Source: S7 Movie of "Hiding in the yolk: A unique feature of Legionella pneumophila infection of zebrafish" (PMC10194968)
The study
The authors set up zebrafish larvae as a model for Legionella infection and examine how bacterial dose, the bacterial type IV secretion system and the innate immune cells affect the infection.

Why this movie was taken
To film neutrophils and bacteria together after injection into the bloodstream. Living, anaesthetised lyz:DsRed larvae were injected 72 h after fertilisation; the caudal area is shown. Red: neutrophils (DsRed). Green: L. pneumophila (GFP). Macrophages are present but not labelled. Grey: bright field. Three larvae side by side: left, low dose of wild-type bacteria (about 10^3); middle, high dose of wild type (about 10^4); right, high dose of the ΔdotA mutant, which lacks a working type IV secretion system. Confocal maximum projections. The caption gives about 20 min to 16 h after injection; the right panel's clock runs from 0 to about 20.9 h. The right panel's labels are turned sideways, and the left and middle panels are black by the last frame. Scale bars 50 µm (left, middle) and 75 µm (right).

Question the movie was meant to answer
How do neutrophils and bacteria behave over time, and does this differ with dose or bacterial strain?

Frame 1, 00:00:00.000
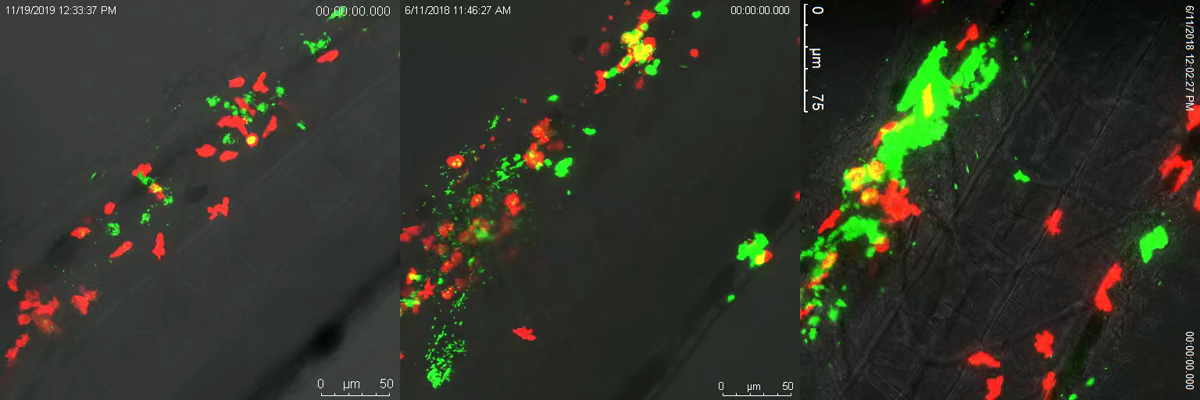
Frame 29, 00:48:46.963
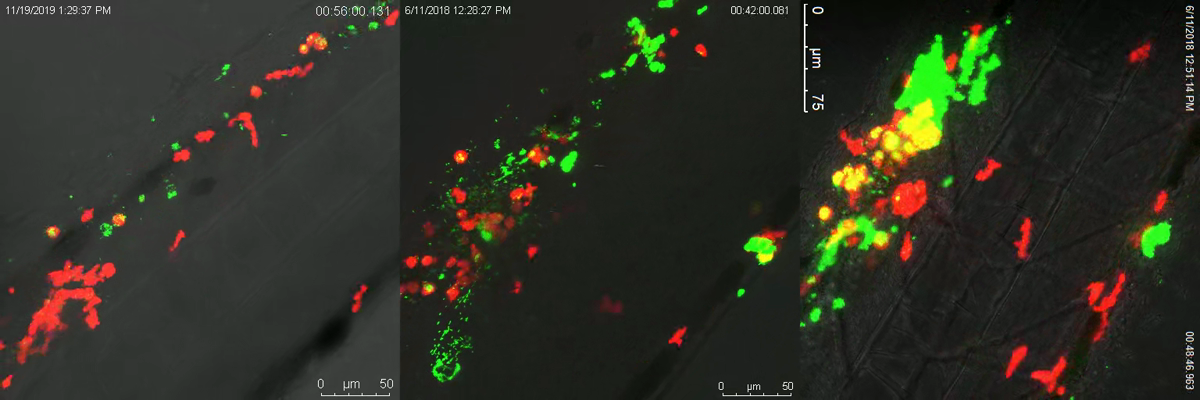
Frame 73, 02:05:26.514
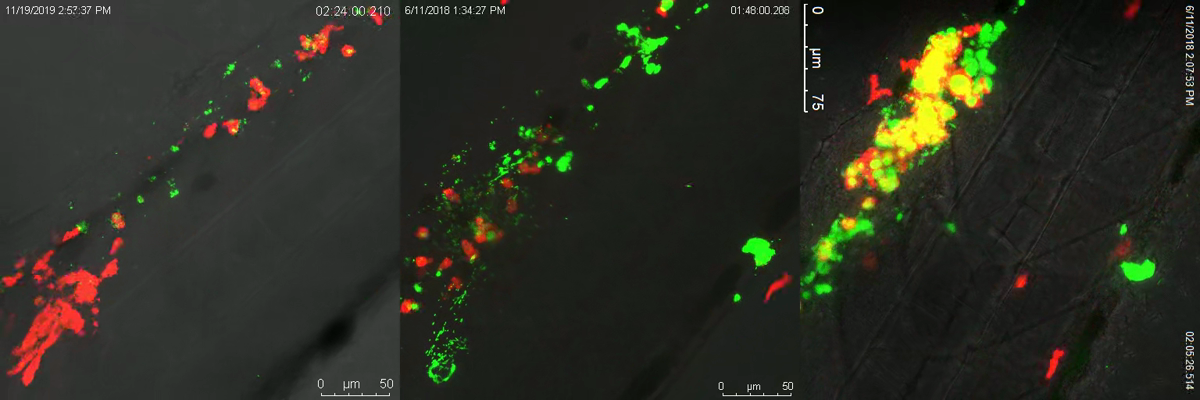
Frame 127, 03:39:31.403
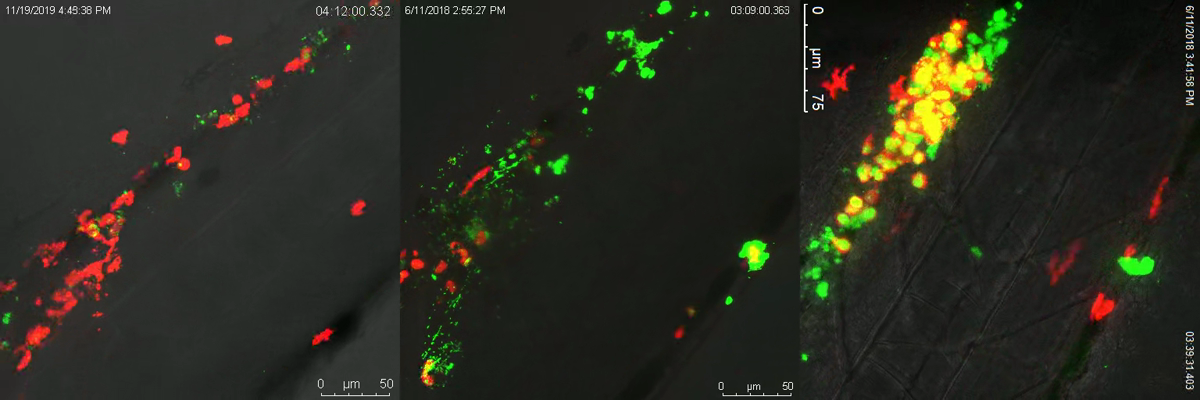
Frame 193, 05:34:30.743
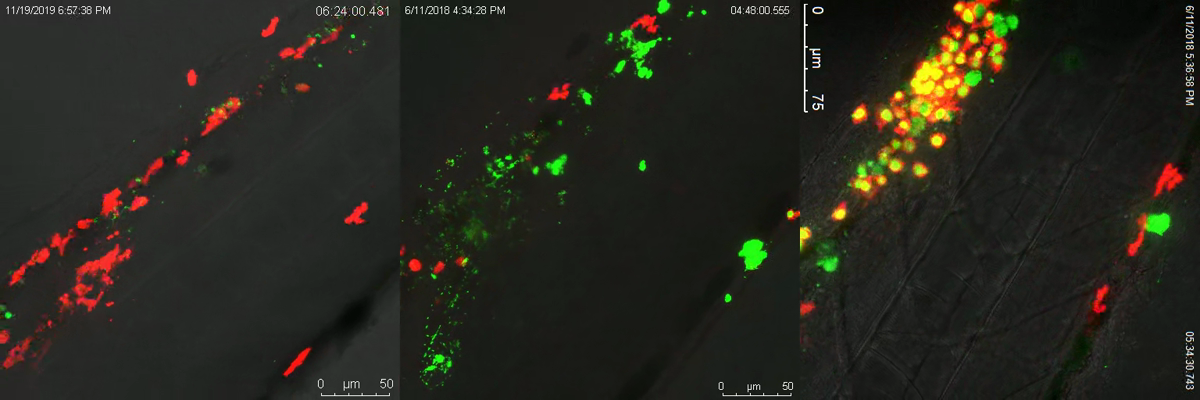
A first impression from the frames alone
Loaded neutrophils lose DsRed in place and leave a cell-sized packet of bacteria. Seen: round, stationary neutrophils speckled or packed with GFP lose DsRed within one to a few frames (panel clock about 12 min, 46-48 min, 2 h 45-48 min; more slowly, 4 h 03-12 min), while the GFP stays as a group on the same spot. Crawling, unloaded neutrophils survive beside them. The ΔdotA neutrophils carry far larger GFP loads and mostly persist for hours. Known: Dot/Icm effectors act on host cells, and lytic death releases cytosolic protein. Inference: uptake of wild type triggers rapid lysis of the neutrophil, and the bacteria stay held together afterwards, perhaps in a phagosome remnant, extracellular DNA or a second phagocyte.

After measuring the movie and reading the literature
Bacteria-loaded neutrophils die suddenly, some leaving packets
In one zebrafish larva given a high dose of Legionella, all six neutrophils tracked by the authors lost their red label where they sat, three of them within a single 90-second frame, and two of the six clearly left a lasting clump of green bacteria; the source paper itself shows and describes this.

Three tests the mechanism needs could not be run: a membrane, DNA or death marker; a load-matched comparison with ΔdotA; and a second larva. S8 is the same larva enlarged, by registration. Cause and mechanism are therefore inferred.

What is seen is clear. In the high-dose wild-type larva, round, nearly static neutrophils carrying green bacteria lose their red cytosolic label where they sit. In S8, with every 1.5-min frame available, all six neutrophils circled by the authors lose red in place. Three of six, cells 1, 3 and 4, lose about 85-90% in a single frame; cell 5 takes at most two frames, cells 2 and 6 several. Other static loaded neutrophils keep their brightness in those frames, and green is unchanged through the drop in cells 3 and 6. Focus, laser, display or bleaching cannot explain this, and a cell walking off fits the one-frame losses poorly.

The claim that a cell-sized packet is left must be narrowed: it is clear in two of six, partial in one and weak or absent in three. Cell 6's packet holds for about 90 min. Cell 3's stays in place but fades, faster than nearby deposits. The ring event is a different sequence: a crawling neutrophil sweeps up the ring, packs it into a ball, then fades over about 10 min while irregular, and the ball persists.

The best reading is permeabilising death of neutrophils holding wild-type bacteria. These six were chosen by the authors as dying, so they give no frequency. Whether a corpse, DNA or an unlabelled macrophage holds a packet is unknown. Most ΔdotA neutrophils stay red and packed for hours, but at least one appears to lose red in place with its bacteria left behind, and the automatic count, contaminated by cells leaving deposits, found events in all three panels. The need for the secretion system rests on the paper's counts, where ΔdotA neutrophils also dip slightly at 24 h.

The source paper already reports it: massive death with rounding and fluorescence loss in the text, sudden red loss with a green packet left in Fig 5C, and persistent green bacteria in the S8 legend. S6 and S7 Figs give population counts and depletion controls only. Similar phagocyte deaths are published for Shigella in zebrafish. What remains is a small timing detail: 'progressively' understates how abrupt the last step can be, in three of six cells. The finding is real and ordinary here.

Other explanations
1. Cell crawls out of the projection or off a deposit: explains many detector hits; does not fit cells 1, 3 and 4, static for many frames and gone in one. About 0.05 for the circled cells. 3D tracks unavailable. 
2. Bleaching, focus or display change: neighbours steady, green unchanged. About 0.02. 
3. Engulfment by an unlabelled macrophage, DsRed then quenched: expected to be slower than 1.5 min (inference); possible for the slow cells. About 0.08. Untestable here. 
4. Packet held by extracellular DNA or a second phagocyte rather than a corpse: untestable here, no DNA or macrophage label.

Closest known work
Nearest: PMC10194968 (opened; the source): same larva and event, Fig 5C and S8. Left over: per-cell timing of the final red loss and the uneven fate of packets (2 of 6 clear). 
PMC3764221 (opened): zebrafish macrophages with Shigella round up, lose label, 'seem to burst' releasing live bacteria; neutrophils there controlled the bacteria. 
PMC5976802 (opened): Shigella-engulfing neutrophils tracked dying in virus co-infected larvae. 
PMC6980646 (opened): S. sonnei kills zebrafish neutrophils, judged necrosis by TEM and inhibitors. 
PMC9345480 (opened): caspase-1 neutrophil pyroptosis with DNA kept inside the cell, mouse lung, Pseudomonas. 
PMC8262857 (opened): human neutrophils restrict Legionella in a Dot/Icm-dependent way; passages found do not describe this death. 
PMC12179218 (not opened; abstract opening only): human neutrophil traps with L. pneumophila in vitro.

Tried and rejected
A loose in-place red-loss detector gave 76 events in the low-dose panel, mostly moving cells, and was dropped. Requiring retained green gave LD 10, HD WT 19, ΔdotA 11, still contaminated by cells leaving deposits; it also goes partly against a clean WT-only claim, and its rates are not used. Load matching between WT and ΔdotA was not done: saturated green, different scale and crowding, one larva each. S8 as an independent repeat was rejected by registration. S6 cannot show who holds packets in S7.

